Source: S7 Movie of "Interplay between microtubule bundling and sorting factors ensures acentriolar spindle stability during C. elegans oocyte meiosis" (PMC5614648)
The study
The authors examine how spindles without centrioles are built and maintained during meiosis in C. elegans oocytes. They use RNAi to deplete KLP-15 and KLP-16, two nearly identical minus-end-directed kinesin-14 motors, and follow spindles and chromosomes by live and fixed imaging.

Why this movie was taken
To follow SPD-1, the worm PRC1-family microtubule bundling protein, during anaphase of oocyte meiosis. Oocytes express mCherry::histone (red, chromosomes) and SPD-1::GFP (green). Left panel: control (empty RNAi vector); right panel: klp-15/16(RNAi). Live, intact worms were filmed by spinning disk confocal at room temperature; frames are maximum projections of typically 10-12 planes 1 µm apart, usually taken every 20-45 s. Each panel has its own clock, apparently min:s; both start at 00:00, and the last frame reads 08:31 (control) and 17:58 (RNAi). Scale bar 5 µm. Other red spots in the field are not identified by the paper.

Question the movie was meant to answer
Where and when is SPD-1 seen relative to the chromosomes during anaphase, and does this differ between control and klp-15/16(RNAi) oocytes?

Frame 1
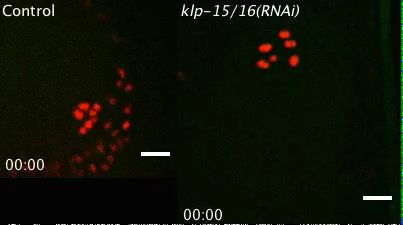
The six bivalents of a *C. elegans* oocyte, each a pair of homologs joined by a crossover, are about to be separated by a spindle built without centrioles. In other work, microtubules nucleate near the chromosomes, motors and crosslinkers sort their minus ends outward into two poles, and in anaphase overlapping microtubules remain between the separating chromosome sets. SPD-1, like its PRC1 relatives, is expected to bind antiparallel overlaps, so its GFP signal can report where such bundles form. KLP-15/16 can crosslink and slide microtubules toward their minus ends. The experiment asks whether SPD-1 still finds its place, and on time, when they are depleted.

Both oocytes appear to be before anaphase of meiosis I: mCherry::histone marks compact bodies, six after RNAi and about that number in control, with no sign of two separating sets. Control chromosomes cluster within roughly 5-6 µm, whereas the RNAi chromosomes lie farther apart, over about 7 µm, consistent with a poorly organised spindle, though viewing angle could contribute. SPD-1::GFP shows no enrichment near either group, only faint diffuse signal, so it is not detectably concentrated on microtubules yet. The dimmer histone-positive spots beside the control oocyte chromosomes are unidentified, possibly sperm nuclei.

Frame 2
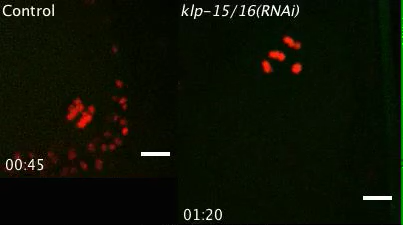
The control oocyte has its bivalents lined up on the spindle, with homologs probably still joined. Its histone-marked chromosomes form two roughly parallel rows with a narrow gap between them, their centres about 2 µm apart. Six bivalents lying side by side along the spindle axis would look like this from the side, one homolog of each pair in each row, because the crossover holds them end to end. Separase may just have begun to cut the cohesin between them, but no wider gap shows it. SPD-1::GFP is not concentrated between the rows, which also fits a spindle that has not yet switched to anaphase: antiparallel overlaps may be sparse, or SPD-1 may not yet be able to bind them.

After klp-15/16(RNAi), the chromosomes have shifted without forming two sets, even though more time has passed on that clock. Two of the four visible masses are elongated or bilobed, probably neighbouring bivalents touching or overlapping in projection, though early homolog separation is possible. They remain spread over about 6-7 µm, and SPD-1 is not enriched there either.

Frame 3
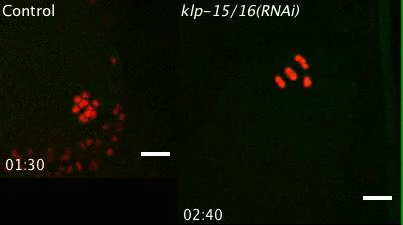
The control oocyte still keeps its chromosomes in one group about 5 µm across, with the two halves no farther apart than before, about 2 µm. Individual lobes are easier to distinguish, as expected of bivalents turning slightly with their homologs still together, and nothing yet shows that the spindle is moving them apart. SPD-1::GFP remains diffuse, at the level of the surrounding cytoplasm, so it has not yet bound any overlaps in detectable amounts.

After klp-15/16(RNAi), the chromosomes have turned and drawn slightly closer, with at least three of the four masses now elongated along nearly the same direction. Bivalents normally orient lengthwise along microtubule bundles, so this shared alignment may mean that some local microtubule order exists or is forming without these motors, though microtubules are not labelled. The elongated masses have not split, which weakens my suggestion of early homolog separation. The whole group's displacement may simply reflect worm movement. SPD-1 is still not enriched around them.

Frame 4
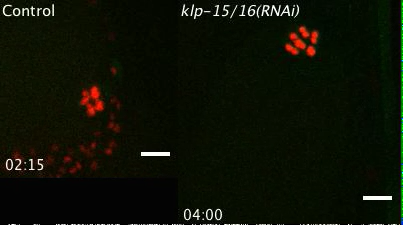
The control oocyte's chromosomes now lie as lobes around a clear centre, and the two rows can no longer be told apart. The spindle has probably turned so that we look nearer its long axis, with the two halves of each bivalent partly overlapping in projection. In other work, C. elegans meiotic chromosomes seen end-on form a ring-like array (PMC11042349), which fits bivalents still held at the plate.

After klp-15/16(RNAi), about six masses are now resolved, and at least three are clearly two-lobed, probably the paired homologs of single bivalents. This argues against my reading of touching neighbours for these masses. Most still share roughly one direction within a group about 6 µm across, which supports some local microtubule order without these motors, but no two sets have formed. SPD-1::GFP is not enriched in either oocyte, as expected if its anaphase binding sites have yet to form or become accessible.

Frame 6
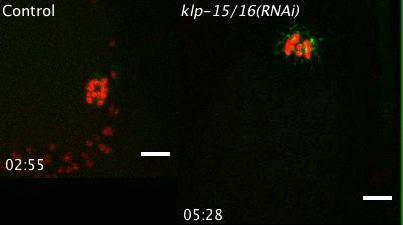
After klp-15/16(RNAi), SPD-1 has begun to accumulate on what are probably microtubules, marking this oocyte's likely entry into anaphase. SPD-1::GFP was absent at 04:00, appears first mainly along one side of the chromosomes by 05:03, and by 05:28 forms puncta and short streaks around and among them, over roughly 8 µm. In other cells, falling CDK1 activity lets PRC1 proteins bundle microtubules in anaphase; a similar switch probably acts here without these motors. What seems to be missing is order: SPD-1 is scattered at many sites, as if overlaps were short and randomly oriented. The chromosomes have drawn into a tighter group, about 5 µm across, with two larger clusters and smaller bodies between them, but no clean separation.

The control oocyte now shows about a dozen small lobes around a clear centre, consistent with resolved homolog halves or very early separation. SPD-1 is at most faintly raised at the chromosome edges. The panels' unaligned clocks do not establish which oocyte recruits it earlier in anaphase.

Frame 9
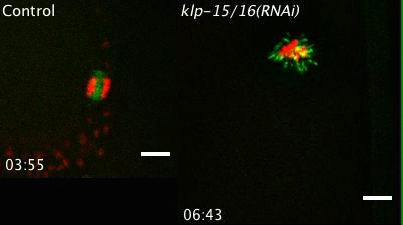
In the control oocyte, SPD-1 now loads between the two chromosome sets, marking the probable antiparallel overlaps of an ordered anaphase spindle. It appears first at the flanks: at 03:15 and 03:35 the signal is strongest at the two ends of the gap, about twice that in the middle by 03:35, and only by 03:55 does it form an even band about 4.5-5 µm long that runs slightly past the ends of both rows. Bundles running along the outside of the chromosomes may thus offer overlaps sooner than the space between them. The rows widen only from about 2.1 to 2.4 µm meanwhile, so SPD-1 arrives as separation begins. In other work SPD-1 likewise starts to load on the midzone during anaphase A (PMC10775986).

After klp-15/16(RNAi), SPD-1 also brightens, but as many short streaks, about 1 µm long, radiating around the chromosomes over roughly 8 µm. Recruitment therefore works without these motors, whereas gathering bundles into one central zone apparently does not. Chromosomes remain in one mass, an elongated bar beside a smaller cluster. SPD-1 overlaps that cluster, though in projection it could lie above or below, and no organised separation is visible.

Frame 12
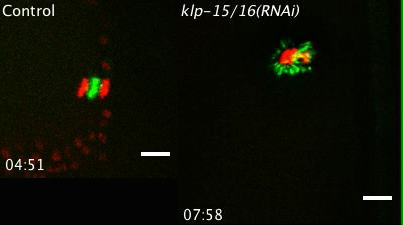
In the control oocyte, the spindle is now driving real separation while SPD-1 concentrates in its middle. The two chromosome sets move from about 2.4 to 3.8 µm apart in 56 s and stay parallel, so they are being moved as units. SPD-1::GFP brightens in the gap, and its band shortens from about 5 to under 4 µm, now roughly matching the rows' length. Probably more SPD-1 is binding as antiparallel bundles draw together sideways. In other work on these oocytes, growth and sliding of microtubules between the sets help push them apart, which would fit but is not shown here.

After klp-15/16(RNAi), SPD-1 stays on many short streaks around the chromosomes, now denser along one flank. Individual streaks change between frames, suggesting dynamic bundles or a turning structure. The chromosomes have compacted into a rounded mass touching a smaller, ring-like cluster. These unequal neighbours, with no SPD-1 band clearly dividing them, do not look like two segregating sets.

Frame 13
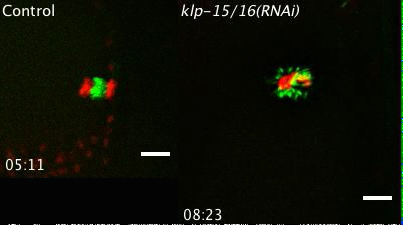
The control spindle keeps pushing its two chromosome sets apart. Their centres go from about 3.8 to 4.2 µm apart in 20 s, roughly the pace of the previous interval, and both sets stay parallel. SPD-1 remains between them, but its zone has thickened along the spindle axis from about 2 to nearly 3 µm and fills most of the gap. Overlapping bundles are therefore probably spread along the axis rather than stacked in one narrow plane, perhaps because microtubules grow as they slide. A slight turn of the spindle could exaggerate the thickening.

After klp-15/16(RNAi), SPD-1 still marks many short streaks and puncta around the chromosomes, over about 7 µm, without merging into one zone. The smaller, ring-like chromosome cluster now looks more open, like a hook. A SPD-1 streak runs along its border with the larger mass, qualifying my statement that no band divides them. It could be a local overlap between them or a bundle lying above or below. The two clusters still touch, so it is not visibly driving separation.

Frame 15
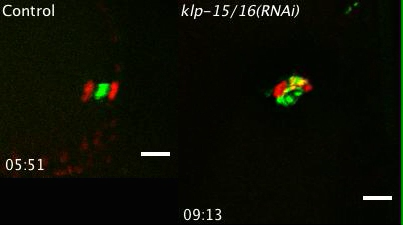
In the control oocyte, the midzone is tightening while the chromosome sets hold their distance. SPD-1 draws in from nearly 3 to about 2 µm along the spindle axis and from about 3.7 to 3 µm across, leaving dark gaps beside both sets. Probably the overlaps are becoming shorter and better aligned, or SPD-1 is being confined to them. The sets stay near 4.3 µm apart, so separation has slowed, although tilt could hide some progress. The thickening I noted at 05:11 was therefore transient, or partly a matter of viewing angle.

After klp-15/16(RNAi), SPD-1 is now consolidating too, but off-centre. By 08:48 most of the radiating streaks have given way to two denser assemblies: a looped one along one flank, and one overlapping a chromosome cluster. Bundles are probably coalescing without these motors, though rotation could contribute. Chromosomes form an arch partly around the looped assembly, and a gap has opened beside the larger, bar-shaped mass. This could be partial separation, but it is not two ordered sets.

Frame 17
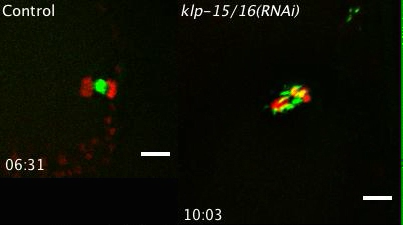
After klp-15/16(RNAi), SPD-1-marked bundles are gaining a shared direction even without these motors. The looped assembly gives way to several separate streaks, about 1-2 µm long, most lying roughly parallel to the long axis of a structure about 7 µm long. Chromosomes now sit mainly as two clusters toward its opposite ends, about 4 µm apart, with little histone signal between them. This strengthens the case for partial separation, probably along locally aligned microtubules. SPD-1, however, flanks and overlaps both clusters instead of collecting between them, so a single midzone is still missing. My consolidation reading at 09:13 was therefore probably too strong; the loop may have been several bundles viewed obliquely, and turning could explain part of the change now.

In the control oocyte, SPD-1 gathers into a compact, rounder body, about 2.5 µm across, consistent either with bundles drawing together sideways or with a spindle tilting toward the viewer. The chromosome sets stay about 4.2 µm apart, but both look broader than at 06:11, by about 15 and 30% in projected area, as tilted rows would. The pause may therefore be only apparent.

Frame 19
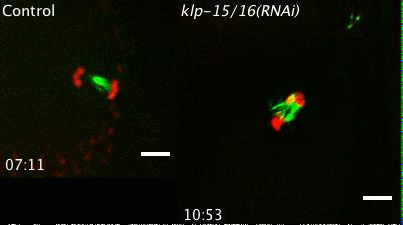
The control spindle comes into better view along its length, showing its chromosome sets much farther apart: about 4.2 µm at 06:31, 6.1 µm at 06:51 and 6.4 µm at 07:11. The step of nearly 2 µm in 20 s is about four times the speed seen before 05:11 and comes as the axis turns and SPD-1 changes from a round body into a bundle about 4 µm long. Tilt had therefore probably hidden progress: steady separation at close to the earlier pace, about 1.4 µm per minute, would have brought the sets nearly as far. Overlap-containing microtubules are probably growing and sliding while staying packed together. SPD-1 now reaches close to the set at the oocyte edge but leaves a gap before the inner one, so the midzone looks asymmetric in this view.

After klp-15/16(RNAi), the two chromosome clusters reach about 5 µm apart by 10:28, then roughly hold. SPD-1 now lies mostly between them, which revises my 10:03 view that it did not collect there. It still forms several bundles, thick along one flank and splayed on the other, and overlaps one cluster. Separation and rough alignment therefore occur after depletion, but bundles are not gathered into a single midzone.

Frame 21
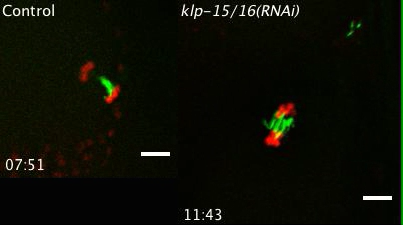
After klp-15/16(RNAi), SPD-1-marked bundles now fill the space between the chromosome clusters as an array of roughly parallel streaks, so a midzone-like region can form after depletion. The thick flank seen earlier has spread into several streaks running from one cluster toward the other, across a zone more than 4 µm wide, broader than either cluster, with stray ends splaying at one edge. This revises my repeated claim that a single midzone is missing: overlaps do gather between the clusters, but are not packed together sideways, fitting a lost crosslinking role for these motors. The clusters stay about 5-5.5 µm apart. Turning probably contributes to the clearer order.

In the control oocyte, SPD-1 stays in one tight bundle, which now bends and meets the chromosome set at the oocyte edge while leaving a gap of about 2 µm before the other. Fainter SPD-1 signal also appears around that edge set, beyond the bundle's end, the first sign that it is entering the space around the chromosomes. Set spacing reaches about 6.7 µm at 07:31, then reads 6.2 µm as the axis turns, so tilt is likelier than true reversal.

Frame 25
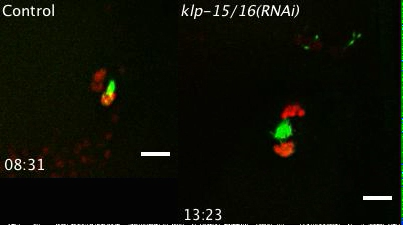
After klp-15/16(RNAi), the SPD-1-marked bundles draw together into a compact midzone as the chromosome clusters move apart again. The zone first splays into two groups, one passing beside a cluster, then merges and narrows from over 4 to about 3 µm, with gaps opening toward the chromosomes. Meanwhile the clusters go from about 5.1 to 6.6 µm apart. My earlier claim that bundles are not packed sideways thus described a passing state: depletion probably delays lateral gathering without abolishing it. SPD-1 itself, or remaining crosslinkers and motors, may suffice once bundles are aligned. Turning may add to the narrowing.

The control record ends at 08:31. Its sets appear only about 3.5 µm apart and the bundle between them shorter, most likely because the spindle has tilted. In both oocytes, a dim SPD-1 haze now surrounds one chromosome set and not the other. In control it extends beyond the bundle's end and strengthens through the last frames, so simple overlap with the bundle is unlikely; SPD-1 may be associating with chromatin or filling a space around it. The set concerned had lain against the oocyte edge in control, whereas after RNAi it is the one facing the oocyte interior, so the two may not be equivalent.

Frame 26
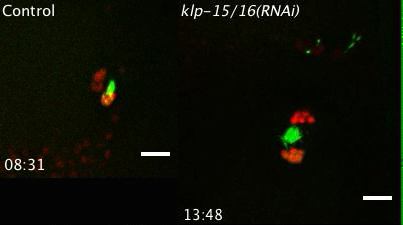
After klp-15/16(RNAi), the midzone holds its compact form while the chromosome clusters pause, still about 6.6 µm apart after 25 s. SPD-1 stays packed in one body roughly 3 µm across, with short, near-parallel streaks fraying at its edges, so the gathering noted at 13:23 was not a momentary arrangement. Overlaps are probably being maintained by SPD-1 and the remaining crosslinkers. SPD-1 also pulls clear of the cluster it had nearly touched, leaving a gap of about 0.5 µm, while one thin bundle still extends toward the other. The overlap zone is therefore better centred between the sets. The whole structure shifts by nearly 2 µm, probably mostly oocyte or worm movement.

SPD-1 signal still coincides with only one chromosome cluster, even though a gap separates that cluster from the dense midzone. Overlap with the midzone in projection is thus less likely, and association with chromatin more plausible, though fainter bundles above or below remain possible. The control record has ended, so its panel adds nothing new.

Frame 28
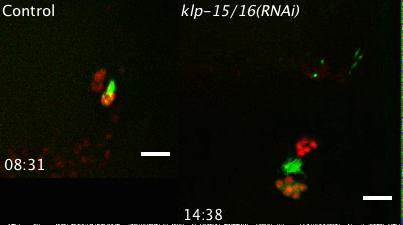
After klp-15/16(RNAi), the chromosome sets resume moving apart at a fairly even pace, from about 6.6 to 7.0 µm by 14:13 and 7.3 µm by 14:38. SPD-1 stays between them in one body about 3 µm across, its edges still frayed into short streaks and a thin curved bundle reaching toward one set. The overlaps therefore stay bundled as the spindle elongates, probably by some growth and sliding, though turning could add apparent distance.

The SPD-1-positive set also loosens, from about 4 to more than 5 µm wide, resolving into six or seven histone bodies. SPD-1 now fills the spaces between these bodies more clearly than it coats them. This weakens my chromatin-association reading: SPD-1 may be entering a forming nuclear compartment or binding fine microtubules around the chromosomes. The other set remains a tighter hook without detectable SPD-1, so the two sets' surroundings differ.

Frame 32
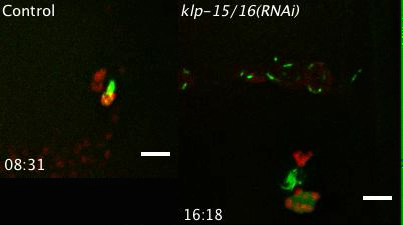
After klp-15/16(RNAi), spindle elongation has reached a plateau: the chromosome sets stay about 7-7.5 µm apart for 100 s. SPD-1 remains between them, but the compact body narrows into a slanted, frayed bundle with a curved streak near the wider set, and its total signal falls by about a third. SPD-1 around the wider set does not fall, so bleaching alone is unlikely. The midzone is probably losing overlaps or SPD-1, although turning could also reshape it.

In the SPD-1-positive set, SPD-1 now fills a smoother domain nearly 6 µm wide, with most histone bodies pushed toward its edge. This makes fine microtubules between chromosomes less likely and a shared compartment more so. The set faces the oocyte interior, while the compact V that lacks SPD-1 lies toward the edge, so a polar body is an unlikely explanation. The compartment could be a forming nucleus, though that would be unexpected straight after meiosis I. Alternatively, the retained chromosomes may be preparing for the next division: in other work, free tubulin gathers again at metaphase II within endoplasmic reticulum around the spindle (PMC11042349), and SPD-1 might do likewise. No membrane is labelled.

Distant SPD-1 streaks beside dim histone signal probably belong to other cells.

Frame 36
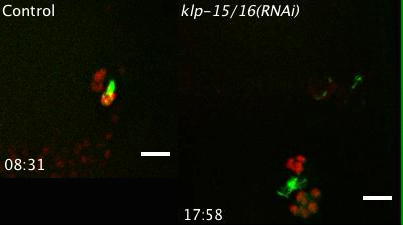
After klp-15/16(RNAi), the spindle still holds its chromosome sets about 7 µm apart, with SPD-1 between them, so the elongation plateau persists. SPD-1 keeps a dense core, but thin bundles fan out on both sides and now spread over nearly 5 µm, lying obliquely across the axis. Overlaps thus persist without becoming the tight, narrow bundle seen in control.

In the wider, inner set, about six rounded histone bodies come apart, the number expected for one set after meiosis I. SPD-1 between them dims by about 40% while the midzone stays as bright, so bleaching alone is unlikely; SPD-1 may be leaving this space. The smooth domain breaks up, which argues against a lasting nucleus, though turning could contribute. Chromosomes loosening on the side kept by the egg would suit preparation for meiosis II.

In these two oocytes, both eventually place SPD-1 between separating chromosomes. Control does so from its first clear recruitment; after depletion, SPD-1 first scatters around the chromosomes and takes minutes to gather. The motors therefore probably organise the overlaps rather than recruit SPD-1.

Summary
An oocyte spindle without centrioles must gather microtubules into ordered antiparallel overlaps, where SPD-1/PRC1 can bind, as it moves homologs apart in what is presumably meiosis I. In control, the two chromosome rows stay about 2 µm apart from 00:45 to 03:15 while SPD-1 is diffuse. SPD-1 then loads as separation starts, first at the two ends of the gap (03:15-03:35) and by 03:55 as an even band. The sets reach about 4.2 µm by 05:11, appear to stay there while the spindle probably tilts, and are about 6.7 µm apart by 07:31 with SPD-1 in one narrow bundle. Tilt makes the last control distances unreliable.

After klp-15/16(RNAi), chromosomes start more dispersed. SPD-1 appears at 05:03-05:28 as scattered puncta and short streaks around one chromosome mass. Roughly aligned bundles and two clusters emerge by 10:03, SPD-1 fills the space between them by 11:43, and a compact midzone forms by 13:23. The sets reach about 7.3 µm apart by 14:38 and stay near 7 µm to 17:58, while the midzone frays and loses signal. Probably the motors help align and gather overlaps, whereas SPD-1 binding and eventual separation can occur after depletion.

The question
In control, SPD-1 lies between the chromosome sets from its first clear recruitment, when they are just over 2 µm apart (03:15-03:55), and stays there as a compact midzone (05:51). From weak signal to an even band takes about 40 s. After depletion, SPD-1 first surrounds the chromosomes as disordered streaks (05:28-06:43), then forms off-centre assemblies (09:13), and lies mainly between two clusters only from about 10:53-11:43, compact at 13:23. So the early pattern differs and gathering takes minutes, while the final location is similar but less tidy. The movie answers "where" clearly for these two oocytes. It answers "when" only partly: the clocks are not aligned to anaphase onset, there is one oocyte per condition, and tilt and projection affect shapes and distances.

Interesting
1. Late on, a dim SPD-1 haze surrounds one chromosome set and not the other, from about 07:51 in control and 12:58 after depletion. In control it extends beyond the bundle's end, so projection of the bundle is unlikely. After depletion that set faces the oocyte interior and loosens into about six bodies, which would suit chromosomes kept for meiosis II; in control it had lain at the oocyte edge, so one explanation may not cover both. The haze is fairly certain and its meaning a guess. Membrane and nuclear-envelope markers with single-plane imaging would test it.

2. Control separation seems to stall near 4.2 µm (05:11-06:31) and then jump by nearly 2 µm in 20 s. Because the sets broaden and SPD-1 rounds up during the stall, and the axis turns at the jump, steady separation seen through a tilting spindle is the likelier reading; from 05:11 to 06:51 the average is about 1.2 µm per minute, close to the earlier 1.4. A real switch in force is not excluded. 3D distance tracking with labelled tubulin and poles would test it.

3. After depletion, scattered bundles align and gather over about eight minutes (05:28-13:23), suggesting slow organisation by SPD-1, other factors or residual KLP-15/16. The gathering is clear, although turning contributes; its cause is unknown. Co-depleting SPD-1 or other midzone proteins, and using double mutants, would test it.

